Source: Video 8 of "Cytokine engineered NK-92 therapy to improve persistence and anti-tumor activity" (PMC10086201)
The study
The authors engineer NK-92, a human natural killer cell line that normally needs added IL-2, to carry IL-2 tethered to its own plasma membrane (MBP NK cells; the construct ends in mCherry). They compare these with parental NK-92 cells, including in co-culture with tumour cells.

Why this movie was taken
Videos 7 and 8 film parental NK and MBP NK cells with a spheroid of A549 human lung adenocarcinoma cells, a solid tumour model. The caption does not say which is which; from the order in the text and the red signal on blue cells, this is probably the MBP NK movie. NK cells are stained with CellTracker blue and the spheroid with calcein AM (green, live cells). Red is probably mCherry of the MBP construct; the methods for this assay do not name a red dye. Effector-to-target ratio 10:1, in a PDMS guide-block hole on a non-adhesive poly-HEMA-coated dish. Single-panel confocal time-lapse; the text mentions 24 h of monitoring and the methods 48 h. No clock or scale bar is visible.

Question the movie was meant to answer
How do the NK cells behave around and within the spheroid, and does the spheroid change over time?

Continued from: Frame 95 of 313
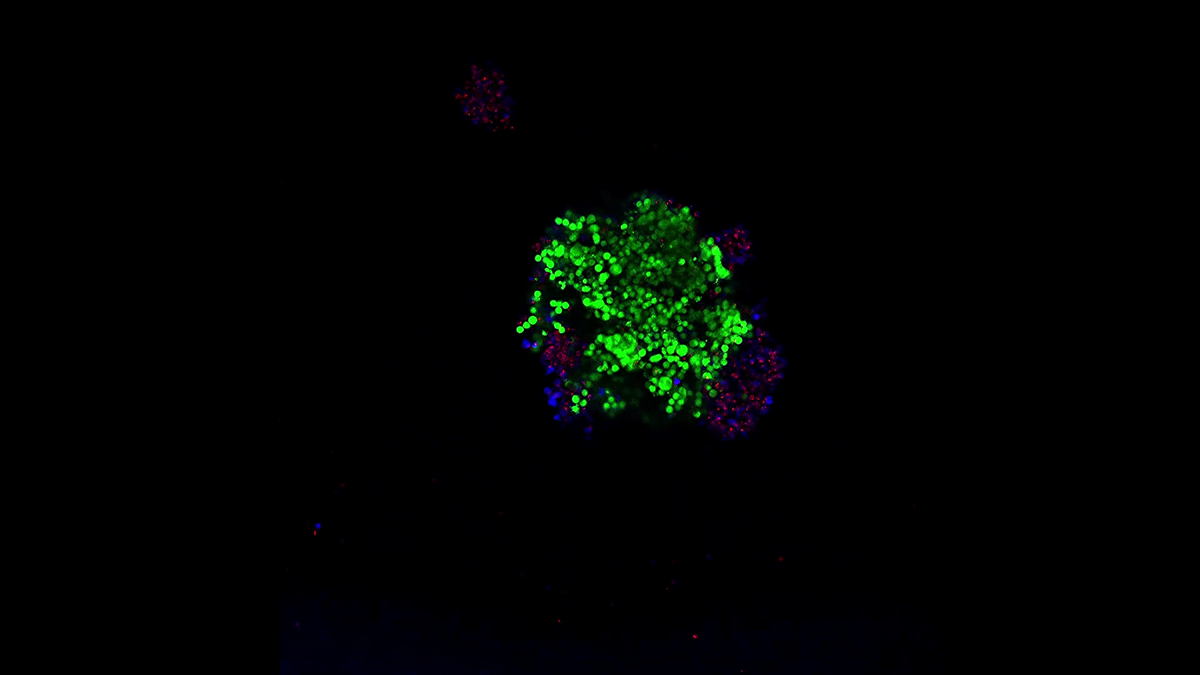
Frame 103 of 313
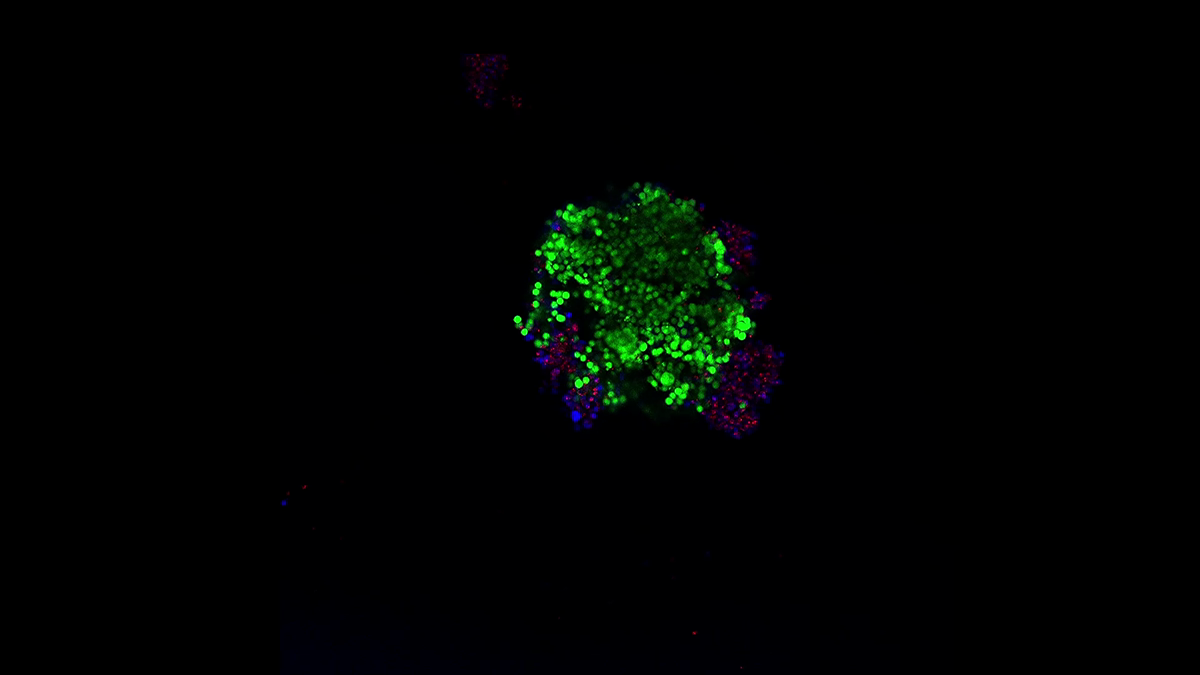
The NK cells at the lower-left shoulder are regrouping into two lobes that grip the loosened A549 lobe. One, dense with puncta of probable mCherry, stays packed in the recess; the other, loose and sparse just before, is now a compact cluster beneath it with relatively more CellTracker. The central A549 cells stay in the same focus throughout, so NK cells drawing together explains the change better than a shift of the whole plane.

Four calcein-bright A549 cells sit in this lower NK lobe, one with a spiky outline, but by the end only two remain bright and the spiky one is gone. Rupture after NK attack would fit and makes this the best candidate for killing so far, though the cells may have been pushed out of plane as the lobe packed. A short chain of calcein-retaining A549 cells now lines the lobes, so part of the earlier thinning was probably displacement rather than death.

On the right flank, a small NK group between the two larger clumps touches the tumour and then stands slightly off it. A small calcein-positive body lies inside the large NK mass: perhaps an A549 cell or fragment pulled from the edge, though NK cells overlying it would look similar.

Calcein dims by about a quarter across the upper and central spheroid, away from most NK contact, while the cells keep their arrangement. Dye loss, bleaching or a change in detection fits this better than local killing.

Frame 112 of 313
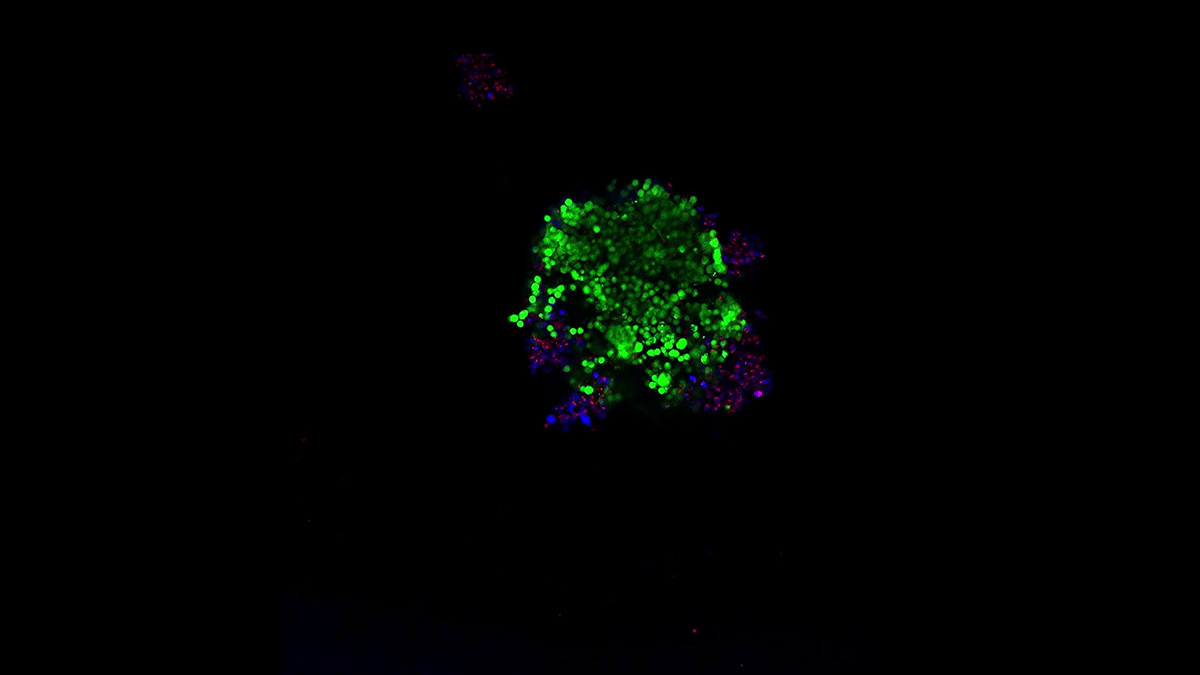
The right-flank NK mass is pressing into the A549 edge. Its lower lobe folds inward and up, and NK-marked cells now lie among the lower-right tumour cells, where a bright row of A549 cells has become sparse and dim. This is the clearest local intermixing on this side. Killing would fit, but so would NK cells pushing targets aside or covering them. The small calcein-positive body inside the mass persists, so if it is an A549 cell, being surrounded has not yet ruptured it.

At the lower-left shoulder the two NK lobes move apart. The lower one stretches outward while its base stays on the tumour, and the A549 chain between them thins to a few cells. Calcein-retaining cells at the left edge fade and then return bright, so brief dimming there reflects focus or movement, not lysis.

The small NK group standing just off the right flank fades from view without re-attaching, so its earlier touch was brief. The central A549 cells keep their arrangement but remain dim.

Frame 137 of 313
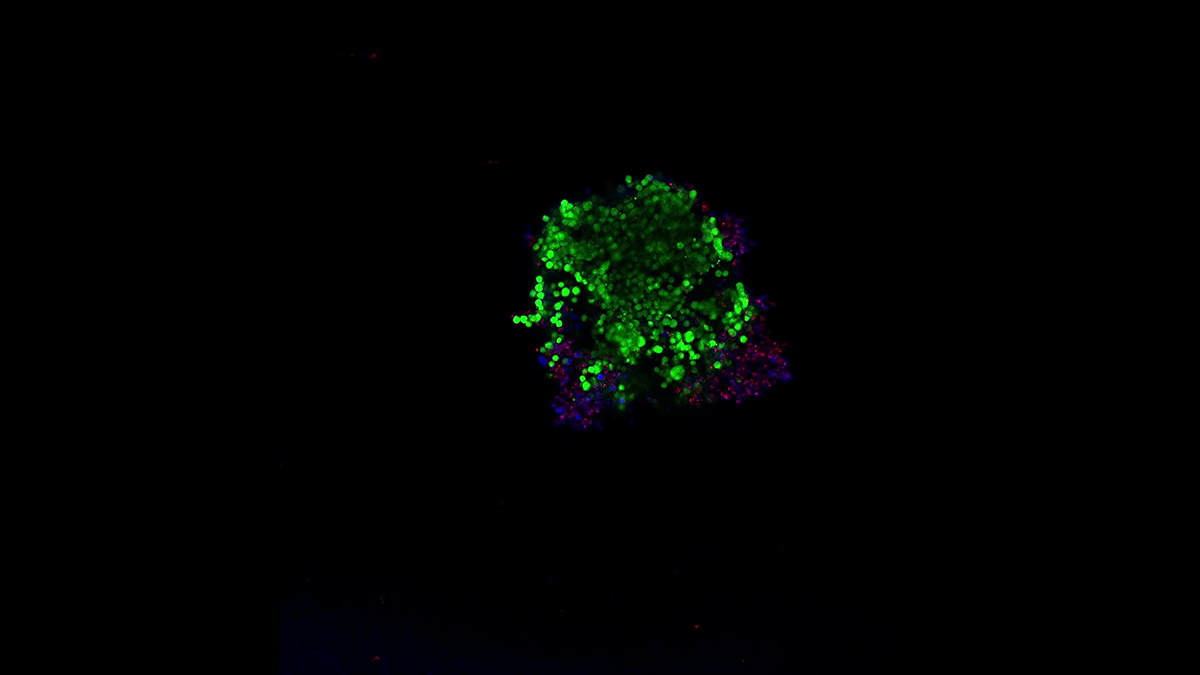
The NK cells at the lower-left shoulder are closing around the loosened A549 lobe. The two NK lobes that had moved apart spread toward each other and rejoin into one band from the recess to the underside, with a small group of calcein-bright A549 cells among them. These tumour cells still hold their dye, so mixing with NK cells has separated them from the main tumour without clearly rupturing them.

On the right, the NK mass reaches along the underside while its outer end stretches away from the tumour. The A549 lobe above it opens from a compact patch into a curved strip with a wider dark gap behind it. Pulling through adhesion could do this, as could loss of the inner cells or a focal shift. The upper-right clump folds back against the flank.

The small calcein-positive body in the right mass is no longer evident, but its fate is unknown. Free clumps drift out of view without docking, so the attached cells do most of the remodelling seen here. The central A549 cells dim further but remain in place.

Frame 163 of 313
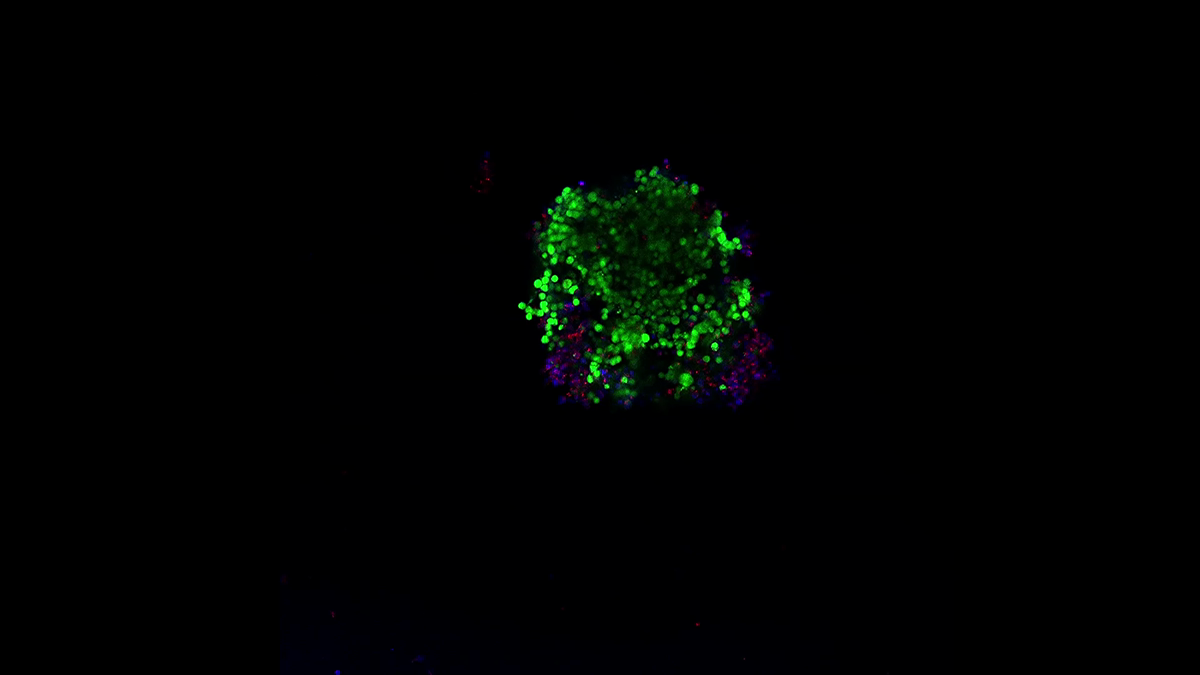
The attached NK cells are pulling back in and compacting against the tumour's underside. At the lower-left shoulder, the NK lobe that hung below the tumour stays extended for a while, then draws up fairly quickly into the recess, leaving a flatter lower border. The right-flank mass follows a similar course: its outer end retracts, the mass rounds up, then loosens along the edge. NK-NK cohesion anchored by tumour contact probably drives both.

Between them, the lower A549 tissue is more fragmented. A small calcein-positive islet now stands apart from the main body across a dark gap, with NK markers beside it. These cells keep their dye, so separation is better supported than lysis, although cells missing from the gap could have died or left focus.

The upper-right A549 strip bends outward again towards a now smaller NK clump, so its straightening was temporary. NK markers also reach the left-hand cavity, but the tumour cells lining it stay bright, and the dim central cells keep their places.

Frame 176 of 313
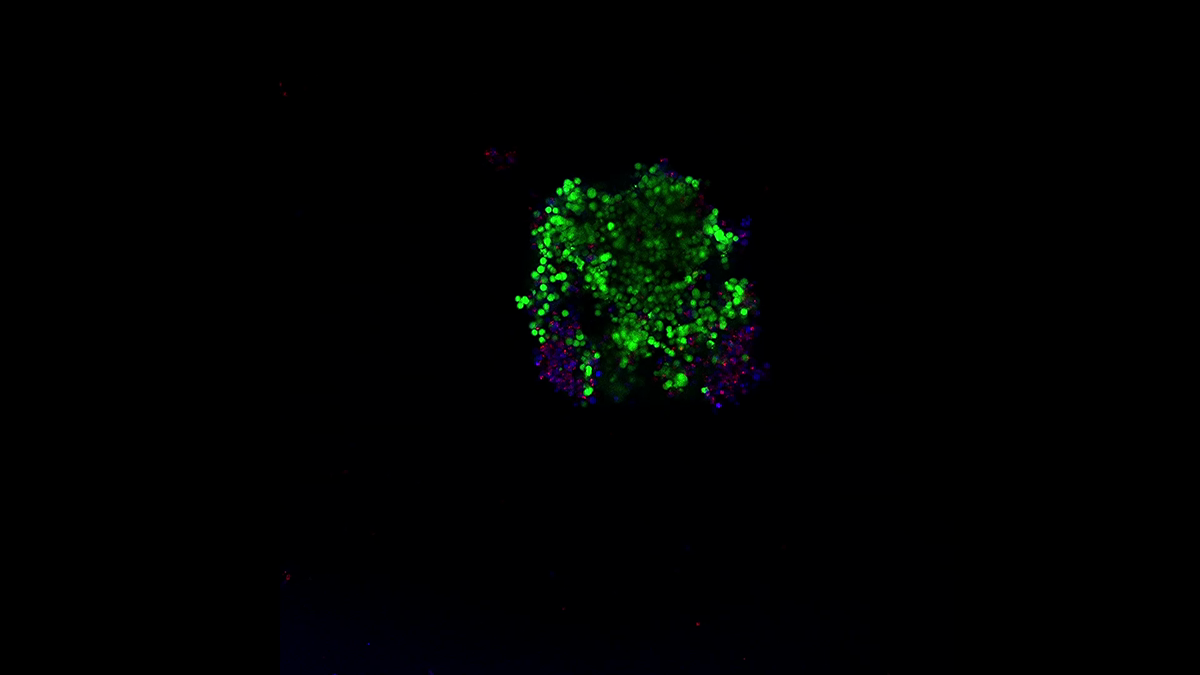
The lower-left NK cells are balling up inside the recess, and the A549 tissue around them is splitting into separate strands. The NK band that reached along the underside draws into a compact oval, probably through NK-NK adhesion and contraction. Calcein-bright A549 cells that had linked it to the central lower lobe shift toward it and end as a short chain along its inner edge, with an open gap behind. Adhesion may have pulled them over; those missing from the gap could be dead or out of focus.

The cavity above also opens into a clear dark space, and NK-marked cells now lie between the cavity and the thinned left A549 strip. This strengthens the case for entry along existing gaps. The outermost left A549 group dims, then brightens again, so that was not lysis.

The right NK mass stays against the flank, and the underside islet beside it keeps its calcein. Fragmentation therefore still outpaces demonstrable killing, while the dim central cells hold together.

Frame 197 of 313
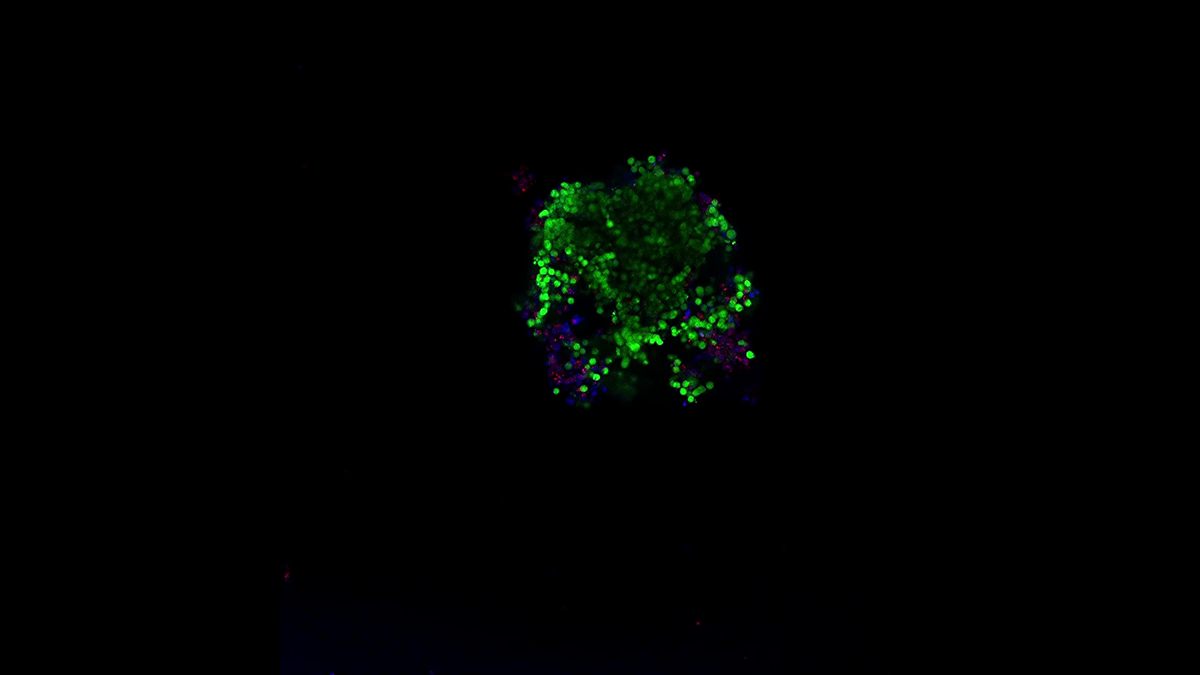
The NK cells at the lower left are mixing with the A549 cells they had pulled loose. Their oval cluster stays compact at first, then loosens late in the interval, and calcein-positive tumour cells that lined its inner edge now lie scattered through it. Motility and rearranging adhesions probably break the tumour chain into singles and pairs. These cells keep their dye, so dispersal is shown but lysis is not.

The right NK mass first stretches outward, then draws up quickly and packs beneath the lower-right lobe, leaving a faint remnant behind. NK markers also lie between that lobe's strands. The nearby A549 islet opens from a compact patch into a loose ring and remains separated, so cohesion within it is weakening, although a tilt could contribute.

The upper-right A549 strip folds back again as the NK clump outside it disappears from view, consistent with released pull. The central cells remain dim but in place, so dismantling is still confined to the lower rim.

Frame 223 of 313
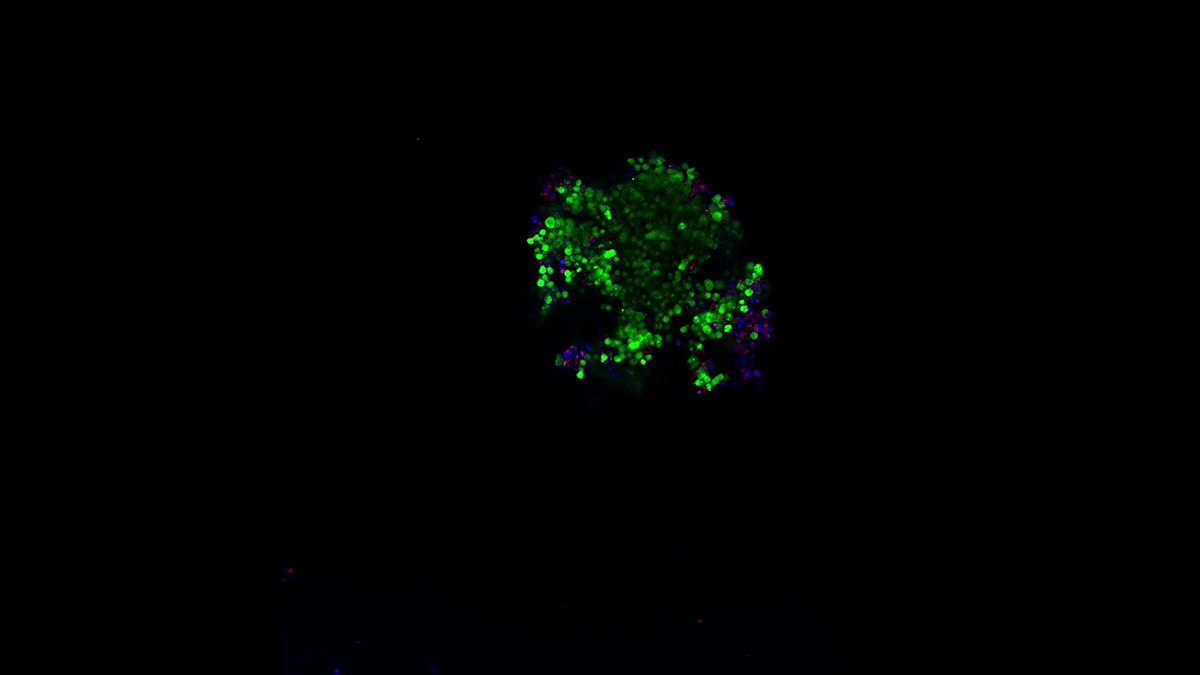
The NK cells at the lower left are losing their hold on the left A549 strip, and the tumour cavity opens to the outside. Early on, their mixed cluster pulls away from the strip's tip and draws toward the central lower lobe. A chain of calcein-positive cells briefly links the two, then shortens, leaving a small NK remnant with only a few bright A549 cells. Some scattered tumour cells were therefore probably drawn back toward the lobe; the rest may have detached, died or left focus.

On the right, the NK mass spreads from beneath the lower-right lobe up its outer flank. The islet there, which looked separated, now meets the lobe through a thin strand mixed with NK markers.

The free NK group beside the upper-left shoulder reaches the tumour, and a distinct clump later appears at that shoulder. NK-marked cells also lie among loosened left-flank A549 cells, so intermixing is extending upward, though a late focal change may exaggerate it. The central tumour stays dim but cohesive.

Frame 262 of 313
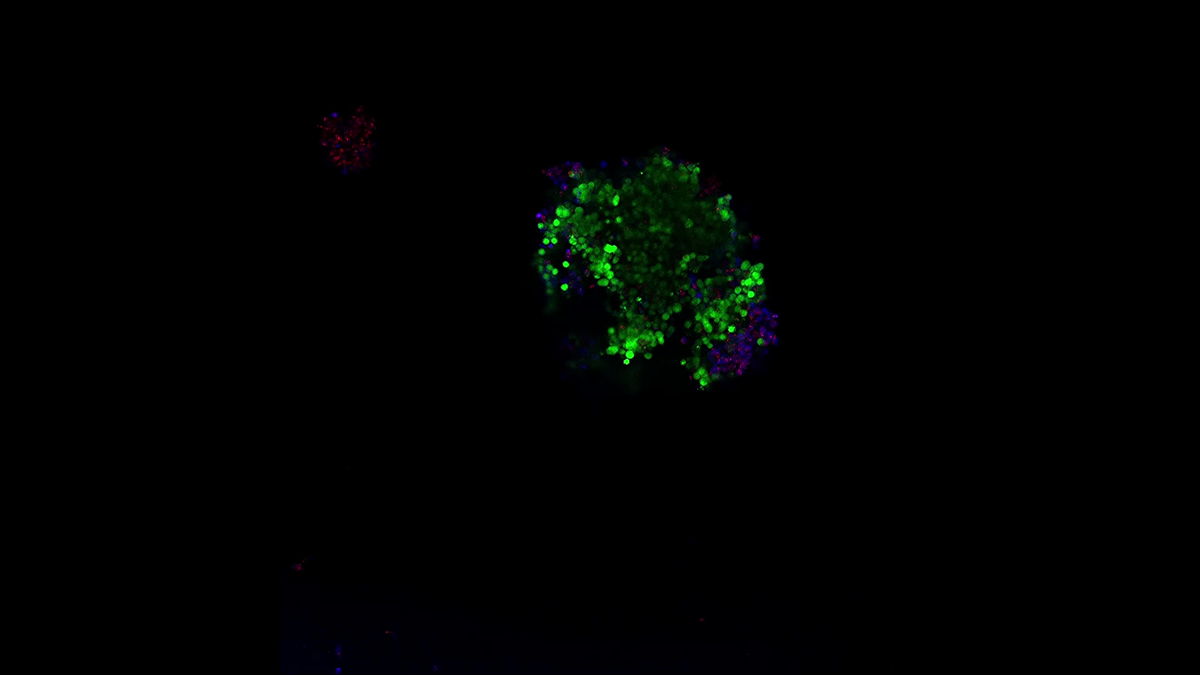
The NK cells on the lower-right side are pulling tumour fragments back together as well as working them loose. Their mass first splits into two lobes, one on the flank and one beside the A549 islet, then fuses quickly and rounds up in the bay between them. As it does, the islet closes up against the lower-right lobe to form a nearly continuous strip, probably because NK cells attached to both contract. The islet's earlier separation was thus partly reversible and not a sign of death.

At the lower left, the NK remnant keeps a few calcein-bright A549 cells for most of the interval, then fades to a haze, NK signal included; leaving the imaging plane explains this better than killing. The left A549 strip thins late to scattered bright cells among NK cells, so loosening there continues, with lysis still unresolved. NK groups also sit on both upper shoulders; the upper-right one enlarges and then dims.

A free NK cluster appears to the left and travels mainly past the tumour, as drift would carry it. Its CellTracker is about a third as bright as in the attached mass, while its probable mCherry is brighter. NK-92 cultures took about two days to double in other work [PMC8926178], so division alone is an unlikely reason; uneven loading or depth may contribute. The dim central tumour stays cohesive.

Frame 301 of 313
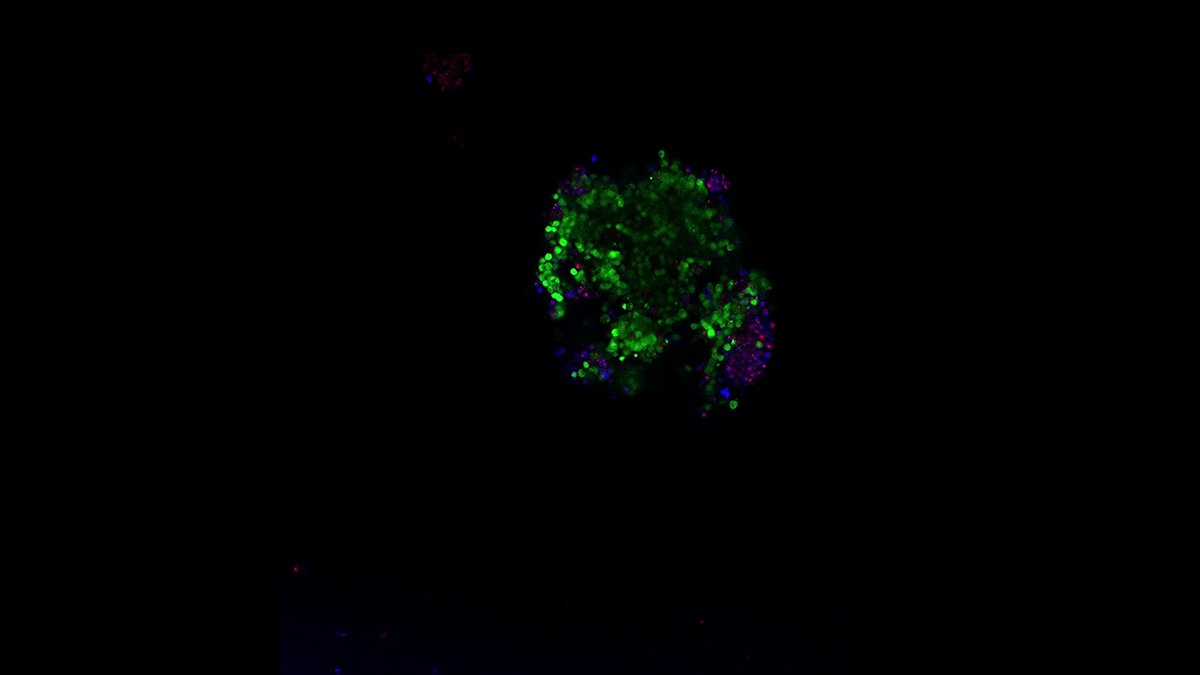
The lower-right A549 strip is thinning beside the NK mass. For most of the interval it stays nearly continuous and ends in a bright tip, while the NK mass elongates along it. Then, between one image and the next, the tip is lost, the lower strip narrows to a loose chain ending in one separate cell, and NK markers mix with dimmer A549 cells at its upper end. The central tumour keeps its cell pattern across the same step, so this is a local change and not a jump in focus: NK traction and wedging probably turned or rearranged the strip, carrying some cells out of plane. Loss of the bright tip could include killing, but no lysis is resolved.

At the lower left, the NK remnant reappears with calcein-bright A549 cells, so it had only left the imaging plane. The left A549 strip also refills into a bright arc beside NK cells, so its late thinning was not lasting loss.

The NK clump at the upper-right shoulder, faint at first, becomes bright and well defined again and stays there, while the free cluster drifts past without docking. The central tumour remains cohesive, so disruption is still concentrated at the rim.

